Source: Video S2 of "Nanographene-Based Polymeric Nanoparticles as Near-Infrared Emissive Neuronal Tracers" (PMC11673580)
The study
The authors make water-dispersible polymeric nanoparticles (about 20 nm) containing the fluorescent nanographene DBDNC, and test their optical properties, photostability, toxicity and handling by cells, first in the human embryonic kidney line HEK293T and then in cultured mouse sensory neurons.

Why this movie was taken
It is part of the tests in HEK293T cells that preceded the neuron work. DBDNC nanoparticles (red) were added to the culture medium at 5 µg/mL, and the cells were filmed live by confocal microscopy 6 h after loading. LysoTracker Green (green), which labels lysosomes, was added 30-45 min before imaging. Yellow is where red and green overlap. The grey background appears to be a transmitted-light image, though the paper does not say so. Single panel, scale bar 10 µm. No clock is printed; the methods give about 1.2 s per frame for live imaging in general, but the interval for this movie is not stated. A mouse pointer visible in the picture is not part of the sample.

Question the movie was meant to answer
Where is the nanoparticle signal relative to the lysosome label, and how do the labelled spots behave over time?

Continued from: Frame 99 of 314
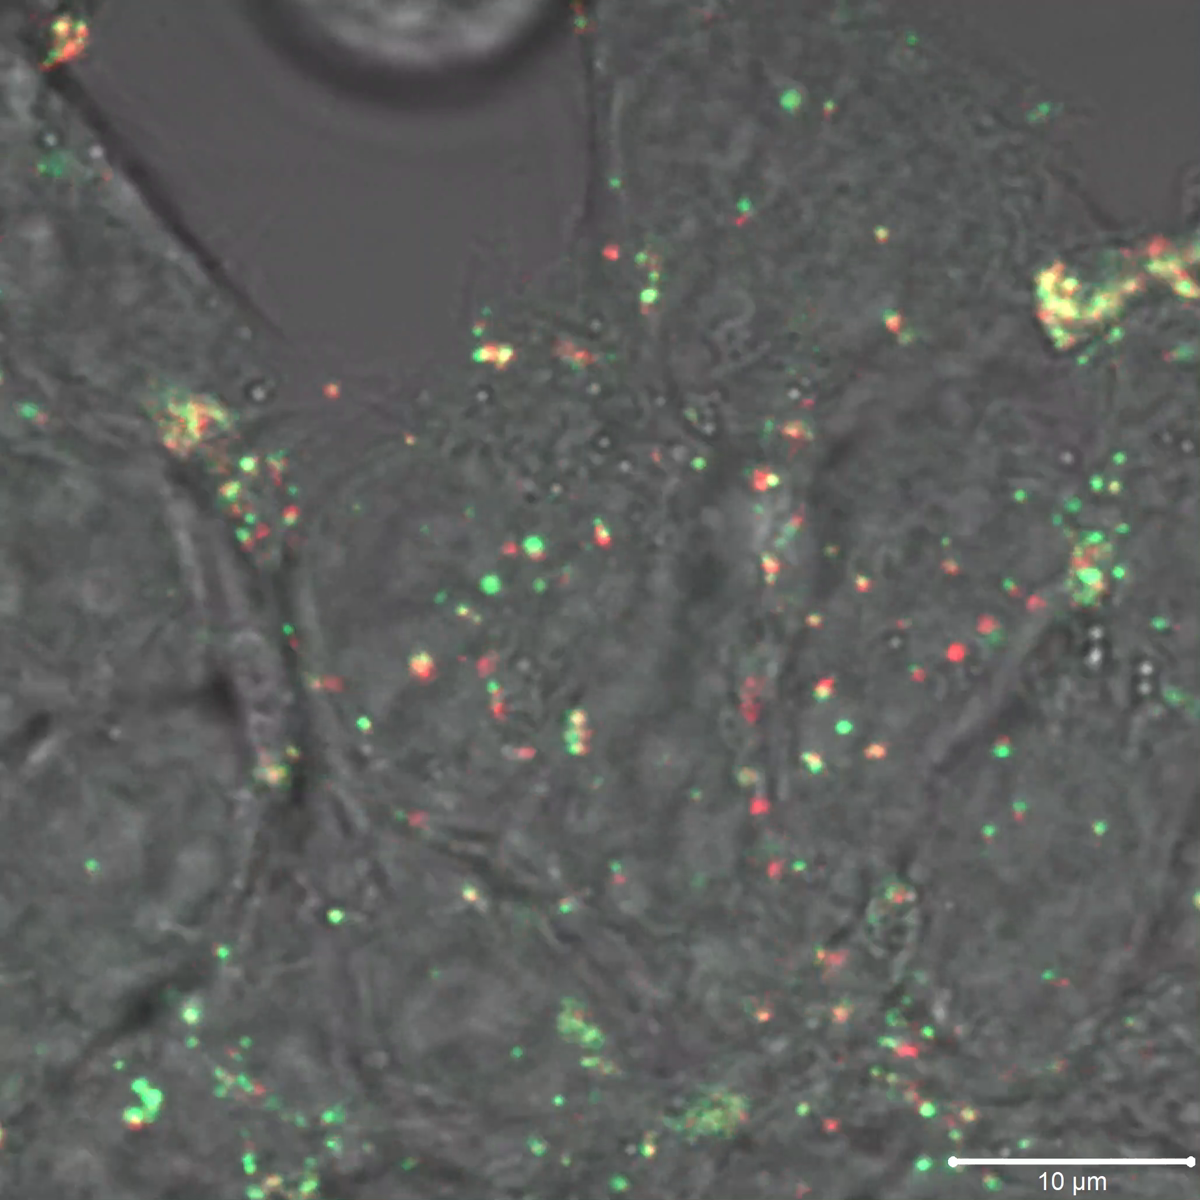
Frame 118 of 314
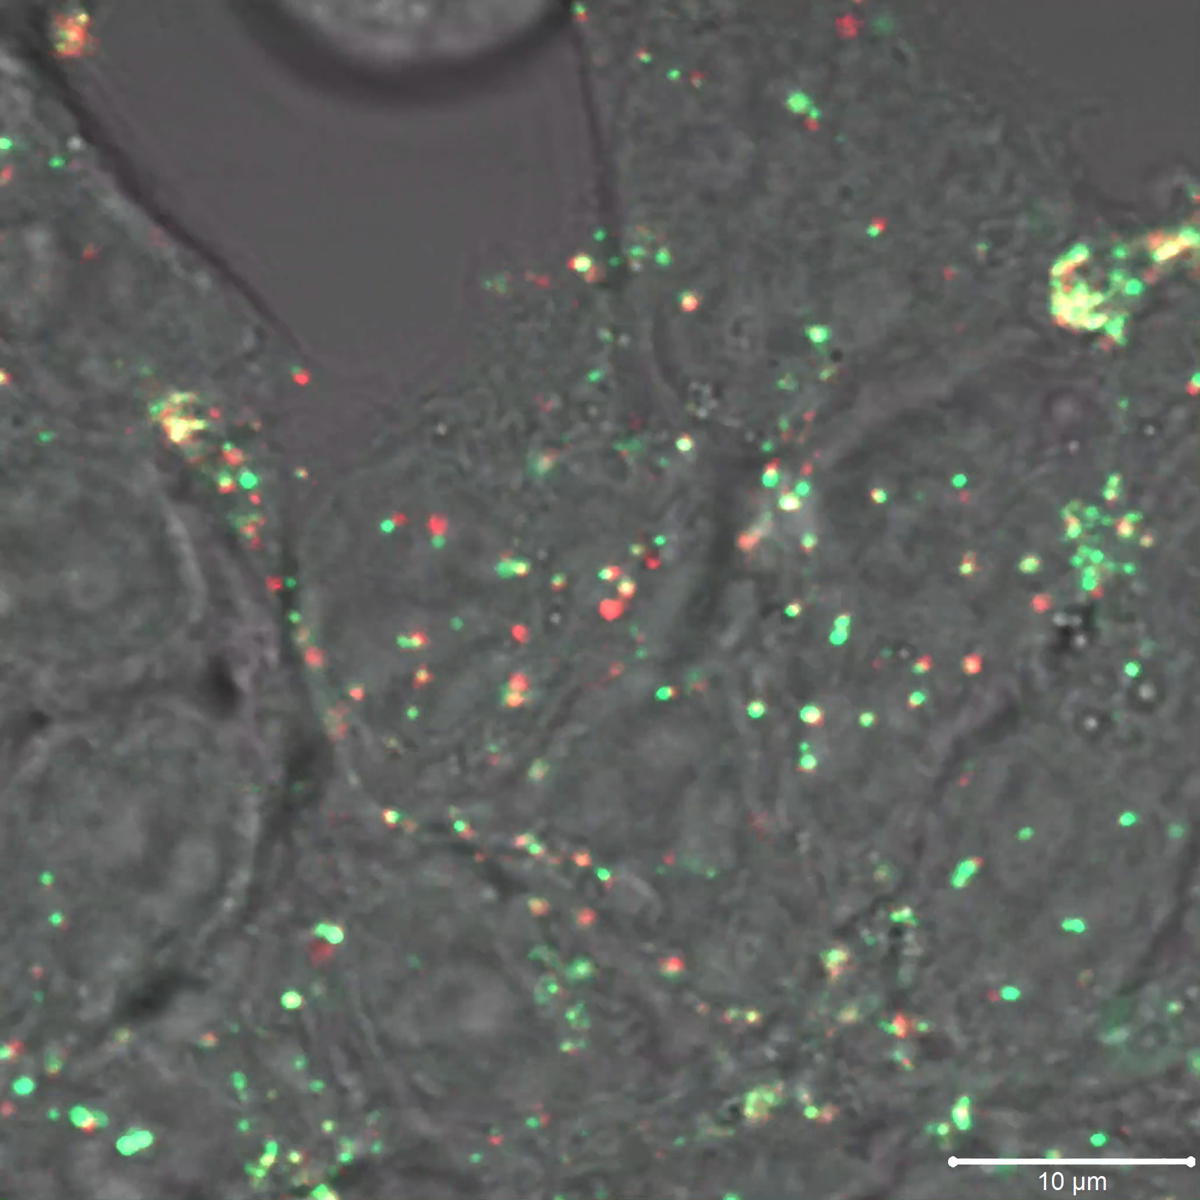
The cells carry on the same local trafficking to frame 117, where the recording ends its first pass; frame 118 is the opening image again, so the abrupt change of organelles and outlines is a replay and not a cellular event. Up to that point, DBDNC spots sat between or beside two bright acidic bodies in the central cell for much of the interval without clearly merging, so contact alone does not visibly deliver cargo. The older double-labelled body nearby stayed put with both labels, strengthening the case for cargo in an acidic compartment. The DBDNC-bright body right of the cell also held its place, without LysoTracker signal.

The acidic label itself has been fading. From the opening image to frame 117 the LysoTracker spot signal fell by about 40% and the detectable spots from about 155 to 88, in every region examined, while total DBDNC signal stayed almost level. Photobleaching is the likeliest cause, as reported for LysoTracker Red under continuous imaging (PMC9618187); focus drift or a general loss of acidity could contribute and cannot be excluded. The brighter LysoTracker puncta at frame 118 are therefore the unbleached start of the recording and show no new acidification. Late LysoTracker-negative spots are weaker evidence for a neutral compartment than early ones.

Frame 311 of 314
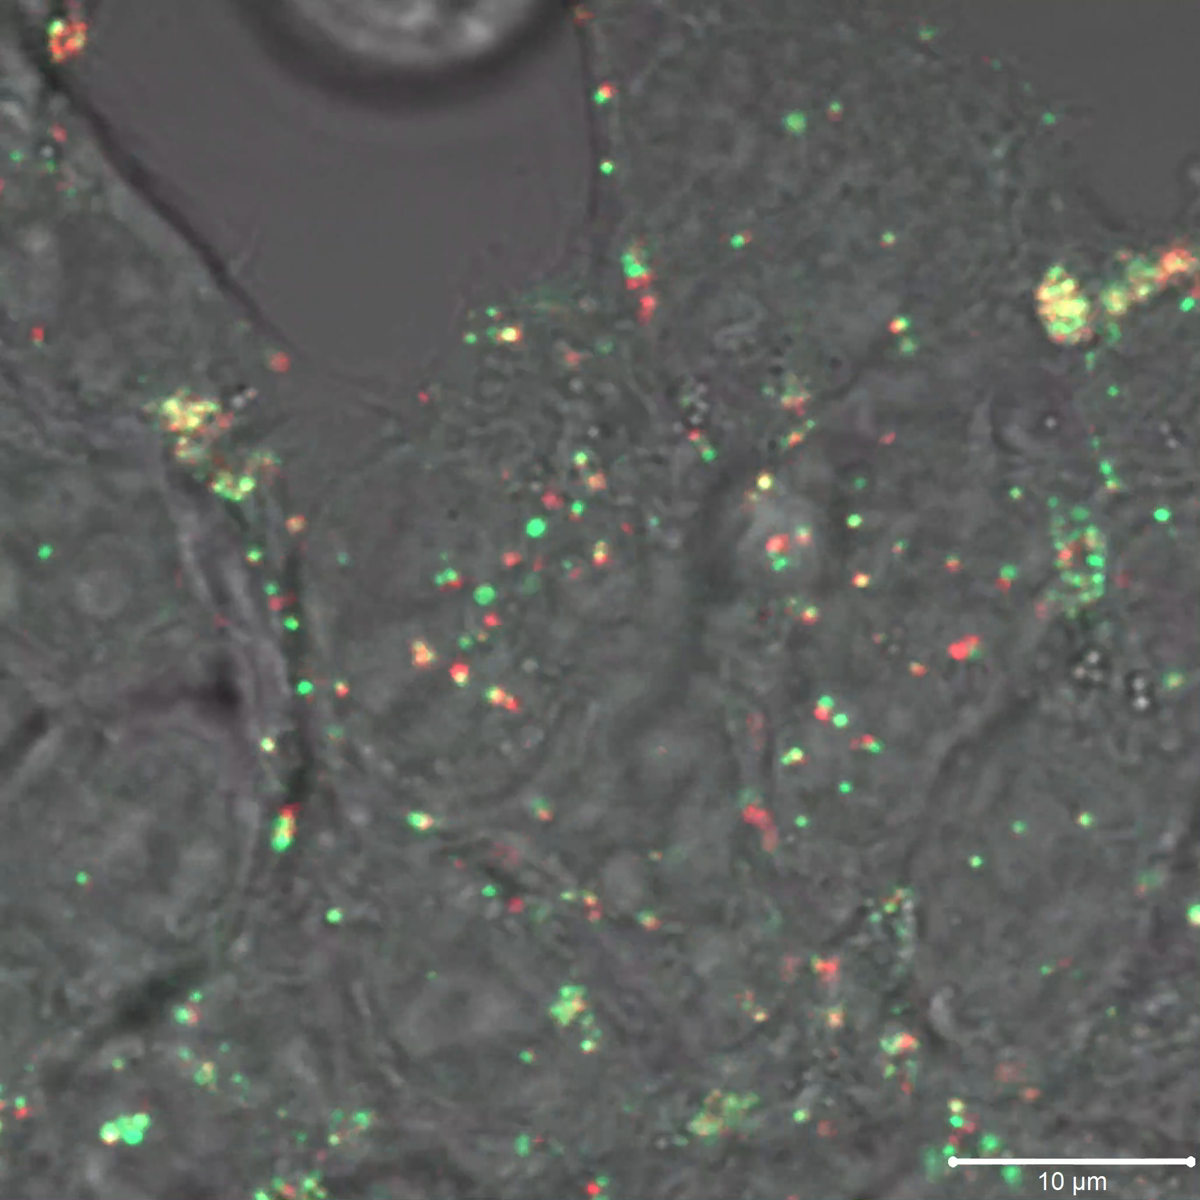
The cells show no new behaviour here, because these frames replay the same short recording. Sequences of vesicle positions, dense-cluster shapes and cell outlines recur in the same order after restarts at frames 118, 194 and 272, and frame 311 repeats the image already seen at frame 84, vesicle by vesicle. Living endolysosomes that jump micrometres between images could not return to one arrangement this way. The resemblance is therefore no evidence for a stable layout, for lasting accumulation sites or for turnover over a longer time.

Within the single recording, the opening image and this later one do differ in real ways. The large upper-right cluster goes from an open horseshoe to a compact, mostly double-labelled mass, and the right-hand cluster looks less dominated by acidic puncta, partly because LysoTracker has dimmed by about a quarter while DBDNC has hardly changed. DBDNC-rich bodies with little LysoTracker persist, and the share of DBDNC spots with a close acidic partner shows no clear rise. Delivery to acidic compartments thus remains incomplete over the time filmed. Cell outlines stay largely intact, without obvious rounding or blebbing, but only for that brief recording.

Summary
HEK293T cells concentrate DBDNC nanoparticles in vesicles, some acidic enough to trap LysoTracker. At frame 1, 6 h after loading, double-labelled, DBDNC-only and LysoTracker-only bodies coexist. The opening image is held to frame 44, and all independent movement falls between frames 45 and 117. In that stretch small vesicles jump and pause, probably through motors on microtubules, while larger bodies creep and dense clusters rearrange in place. Carriers and acidic organelles repeatedly touch and part: a pairing present at frame 79 travelled about 2.6 µm and lost its LysoTracker component between frames 84 and 85, whereas an older double-labelled body beside it kept both labels to frame 117.

From frame 118 the same recording replays, restarting again at frames 194 and 272; frame 311 is the image of frame 84. The movie holds only about 59 distinct images, roughly 70 s if the general 1.2 s interval applies, so it says nothing about long-term stability. Over one pass LysoTracker spot signal falls by about 40% while DBDNC stays almost level, most likely because the dye bleaches.

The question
Partly answered. DBDNC signal overlaps LysoTracker in the dense clusters and in many scattered puncta. About a third of DBDNC spots have a LysoTracker peak within 0.4 µm, against about 3% expected by chance, and this share shows no clear trend. Other spots carry only one label or merely touch (frames 1, 52, 79, 99). Nanoparticles are thus probably in acidic endolysosomes, though not exclusively. LysoTracker does not separate lysosomes from late endosomes, and it misses non-acidic terminal lysosomes (described in rat kidney, HeLa and MCF7 cells, PMC5026700), so DBDNC-only spots may still be lysosomal. Over time, the labelled spots move locally and change partners; some keep both labels (one near the centre, frames 79, 99 and 117). No fusion or cargo transfer is demonstrated. A small offset between the labels (about 0.2 µm), possible delays between channel scans, focus drift, fading LysoTracker and the unstated interval limit tracking.

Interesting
1. A DBDNC-bright body right of the central cell stays nearly still. It has a faint LysoTracker core at frames 1 and 45, which is gone by frame 52 and does not clearly return (frames 79, 99, 117). It could have parted from an acidic vesicle, lost its acidity, become a non-acidic terminal lysosome, or be a surface aggregate that an acidic vesicle once overlapped. I am confident of the persistence and the loss, not of the cause. An impermeant surface label, Rab5 and LAMP1 markers, a pH-ratio dextran and a galectin-3 damage reporter would separate these.

2. The acidic bodies at lower left stretch, turn and curl as one lobed chain, with DBDNC signal at one end (frames 79, 99). Tethering without full content mixing is plausible; moderate confidence. Super-resolution imaging, photoactivated lumenal cargo and HOPS depletion would test it.

3. The dense clusters hold position while their shapes fluctuate; the upper-right one passes between horseshoe-shaped and compact (frames 1, 79, 99). They may be microtubule-minus-end accumulations that exchange vesicles; low to moderate confidence, since focus changes could contribute and the record is brief. A centrosome marker, nocodazole and three-dimensional tracking would test this.

